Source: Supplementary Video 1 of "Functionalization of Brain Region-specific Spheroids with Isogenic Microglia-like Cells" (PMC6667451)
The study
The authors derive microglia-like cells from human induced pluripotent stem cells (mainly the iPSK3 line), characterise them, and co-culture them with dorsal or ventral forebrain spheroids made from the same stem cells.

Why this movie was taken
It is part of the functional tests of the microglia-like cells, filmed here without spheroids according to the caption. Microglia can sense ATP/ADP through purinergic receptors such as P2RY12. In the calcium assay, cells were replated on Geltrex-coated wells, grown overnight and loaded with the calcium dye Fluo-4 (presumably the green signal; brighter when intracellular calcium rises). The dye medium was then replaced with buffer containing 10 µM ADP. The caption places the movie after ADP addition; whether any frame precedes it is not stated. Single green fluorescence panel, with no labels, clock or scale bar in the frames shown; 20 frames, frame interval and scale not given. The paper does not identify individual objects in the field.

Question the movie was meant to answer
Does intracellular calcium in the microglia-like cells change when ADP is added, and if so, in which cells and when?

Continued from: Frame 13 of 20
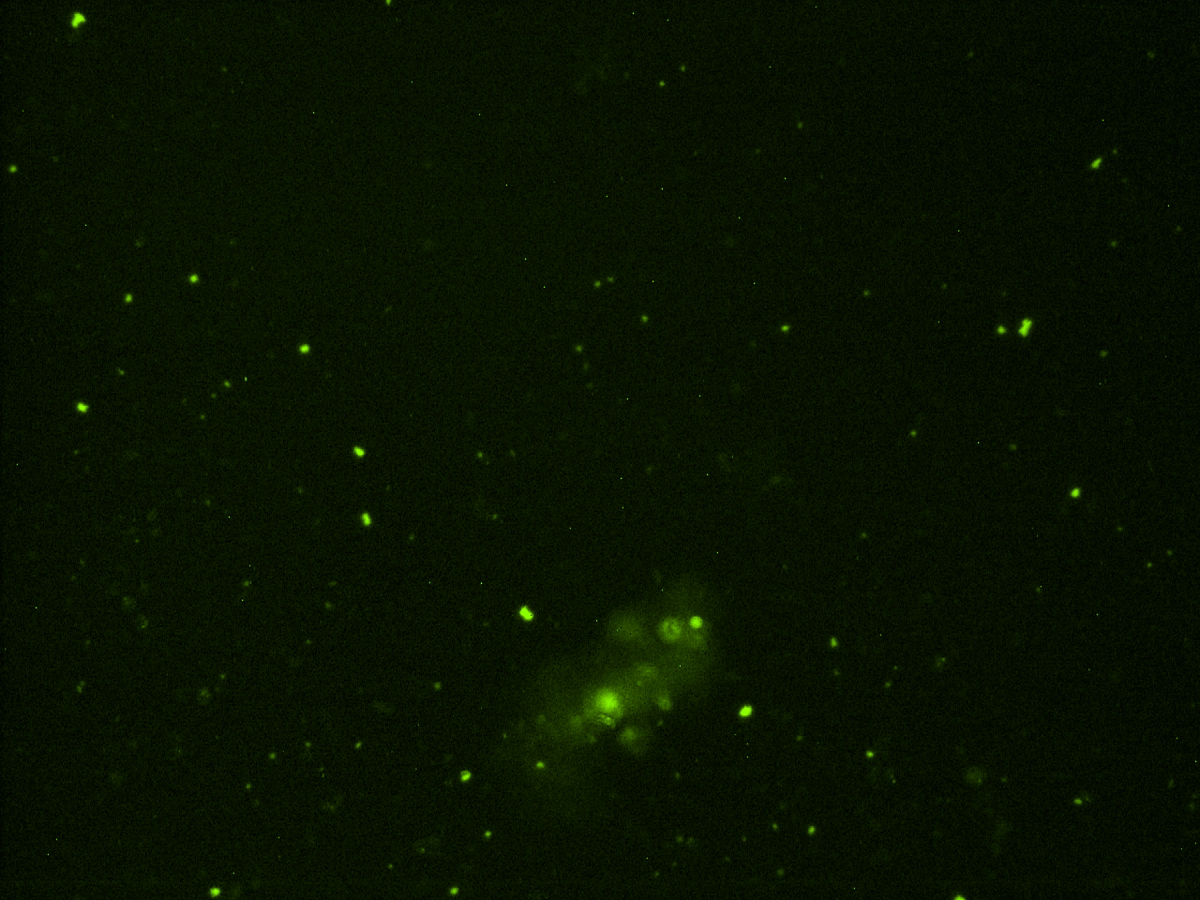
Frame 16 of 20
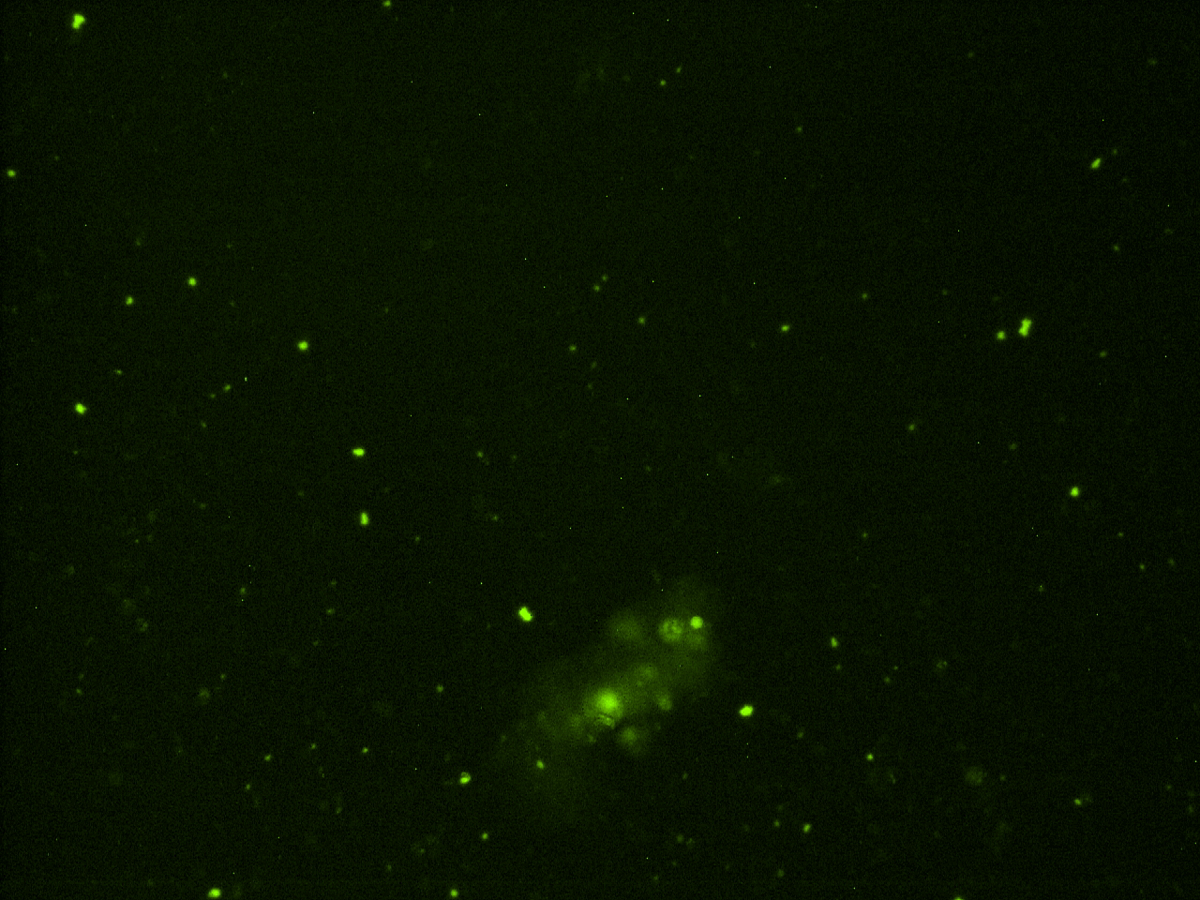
The attached microglia-like cells keep shifting and turning, still without a detectable calcium response to ADP: bright cells hold their intensity and dim ones stay dim. Individual neighbours can move oppositely, one bright cell shifting one way while the next shifts roughly the other, and two elongated bodies near them pivot gradually at steady brightness. Across the field, however, about three times as many bodies move with the drift seen in the earlier frames as against it. A persistent weak current acting on loosely held cells or fragments, each free to swing on its own attachment, therefore explains the motion better than independent crawling, which remains possible for a few.

In other work, human stem-cell-derived microglia migrate up an ADP gradient through P2RY12 and P2RY13 [PMC12424127], and ADP added to the whole bath makes them move faster [PMC8906810]. Here ADP was added to the whole bath, and the shared direction also carried floating material, so it is not evidence of chemotaxis.

The aggregate stays almost fixed and its patchy disc keeps its pattern, with no sign of a calcium rise.

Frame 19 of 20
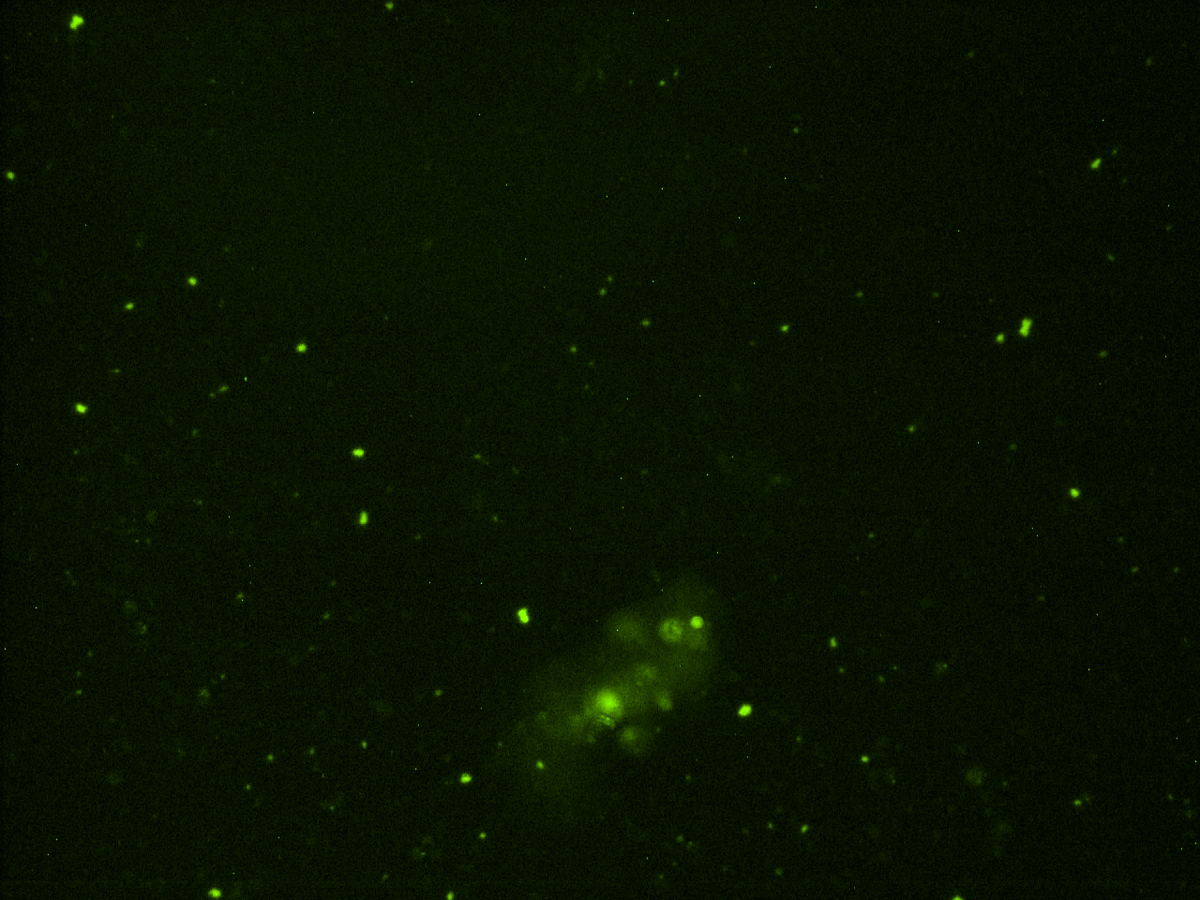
The microglia-like cells reach nearly the end of the movie without a detectable calcium response to ADP: no dim cell switches on, and the bright cells keep their relative levels while all fade slowly together. This does not show that they lack ADP receptors. A store-release spike could have come before filming or between frames. Without a known pre-ADP baseline, an early sustained rise would look just like this nearly steady brightness, and its slow decline could resemble bleaching.

The two-lobed body beside the aggregate turns steadily at nearly constant brightness, while an elongated body farther away swings one way and partly back. That reversal restores rocking as an explanation for some bodies, which I had played down. Most of the small bodies that move still creep in the shared drift direction while the much larger aggregate does not move, so loosely held cells or fragments are probably being pushed by the buffer; slow crawling remains possible. The aggregate's patchy disc is unchanged, giving no sign of calcium activity there.

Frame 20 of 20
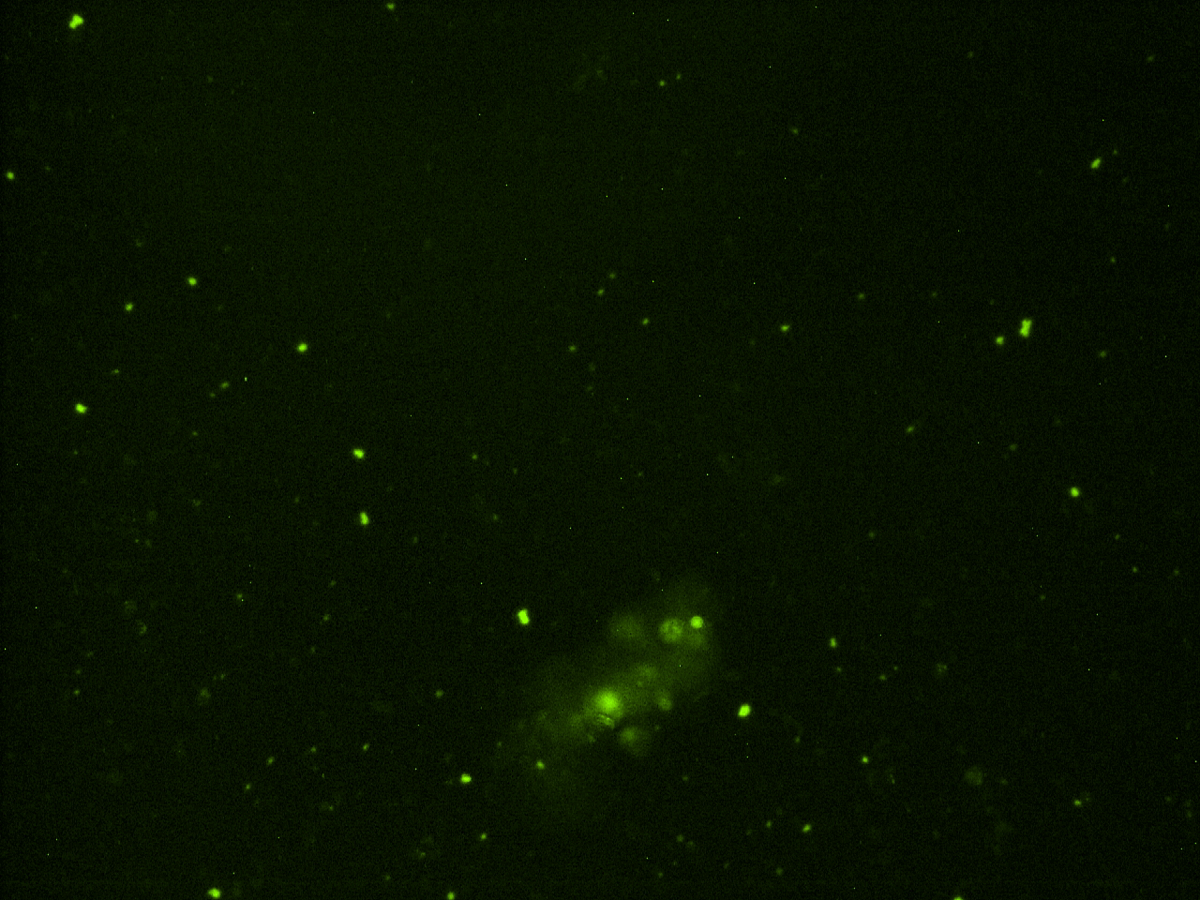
The microglia-like cells end the movie without any calcium rise: no dim cell switches on, and the bright cells keep their ranking at about a tenth below their starting Fluo-4 level. The fade is shared and gradual, so bleaching or dye loss is a likely cause, though a slow return from a calcium rise that began before filming would look similar. The movie therefore gives no visible evidence of a response to ADP, but it cannot rule out one that came before filming, fell between frames or was hidden in the saturated cells.

Several cells still turn at steady brightness. Two bright elongated neighbours away from the aggregate pivot in opposite senses, while their centres barely move. Bodies tethered at one or a few points and jostled by the buffer could do this, as could cells shifting their grip on the Geltrex; such pivoting is not migration.

The aggregate is still. Its disc, the curved bands beside its core and the core itself are unchanged over this interval, so it ends as a settled clump with no sign of calcium activity.

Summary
Microglia read extracellular ADP as a sign of nearby damage. In other human stem-cell-derived microglia, P2RY12 and P2RY13 signal through phospholipase C and IP3 to release stored calcium, giving a rapid peak and then a raised level for several minutes [PMC8906810], which Fluo-4 would report as brightening. Here, the settled microglia-like cells show no such rise. From frame 1 to frame 20 the bright, compact bodies stay bright, the faint ones stay faint, and no group lights up together. Instead they fade together, gradually, by about a tenth.

The large change comes from suspended material. A diffuse haze at frame 1 becomes a multi-part aggregate by frame 4 and sharpens through frame 7. It is nearly settled by frame 10 and fixed from frames 16 to 20. Its parts brighten as their outlines sharpen, so a labelled clump coming into focus explains this better than calcium entry. Meanwhile, most small bodies that move creep the same way the aggregate and a second faint haze drifted, typically by about one body width over the movie, while others stay put. A weak current in the buffer acting on loosely held cells or fragments is the likeliest cause. The frame interval is unknown, so none of these rates can be put in seconds.

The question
The movie answers the question only partly. No settled cell shows a detectable calcium rise in any of the 20 frames; comparing frames 1, 4, 7, 16 and 20 shows this best. I therefore cannot name a responding cell or a response time, although the caption announces calcium transients. A few faint bodies seem to brighten, but only where another body drifts against them. The aggregate brightens between frames 1 and 7, but focus and movement confound that change, though some calcium rise within it remains possible. The movie does not show that the cells are insensitive to ADP: a transient could precede frame 1 or fall between frames, and a sustained rise could already be present and slowly declining, which would resemble the shared fade. Saturation could hide increases in less than half of the bright bodies, and in none of the faint ones. A confirmed pre-ADP baseline is missing.

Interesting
The bright and faint bodies keep their ranking throughout. This could reflect dye loading, cell health or stable differences in resting calcium. I am confident of the pattern, not its cause. Ratiometric dye, a viability stain and ionomycin followed by a calcium chelator would separate these, and the ratiometric dye would also show whether the shared fade is bleaching or falling calcium.

The aggregate's patchy disc is about twice as wide as its compact neighbour and many settled bright bodies. It could be a tight clump or a large cell with dye held in vesicles, and some smaller bodies could be shrunken cells or fragments. Confidence is low, since defocus enlarges outlines. Confocal stacks with nuclear, membrane and IBA1 staining would test this.

Two elongated bodies pivot between frames 16 and 20 with little net travel, while many fainter bodies drift in one shared direction. Weak tethering in a current seems more likely than active movement, with moderate confidence. Tracking them in still buffer, with and without actin inhibition, and then in a local ADP gradient would separate jostling, crawling and chemotaxis.

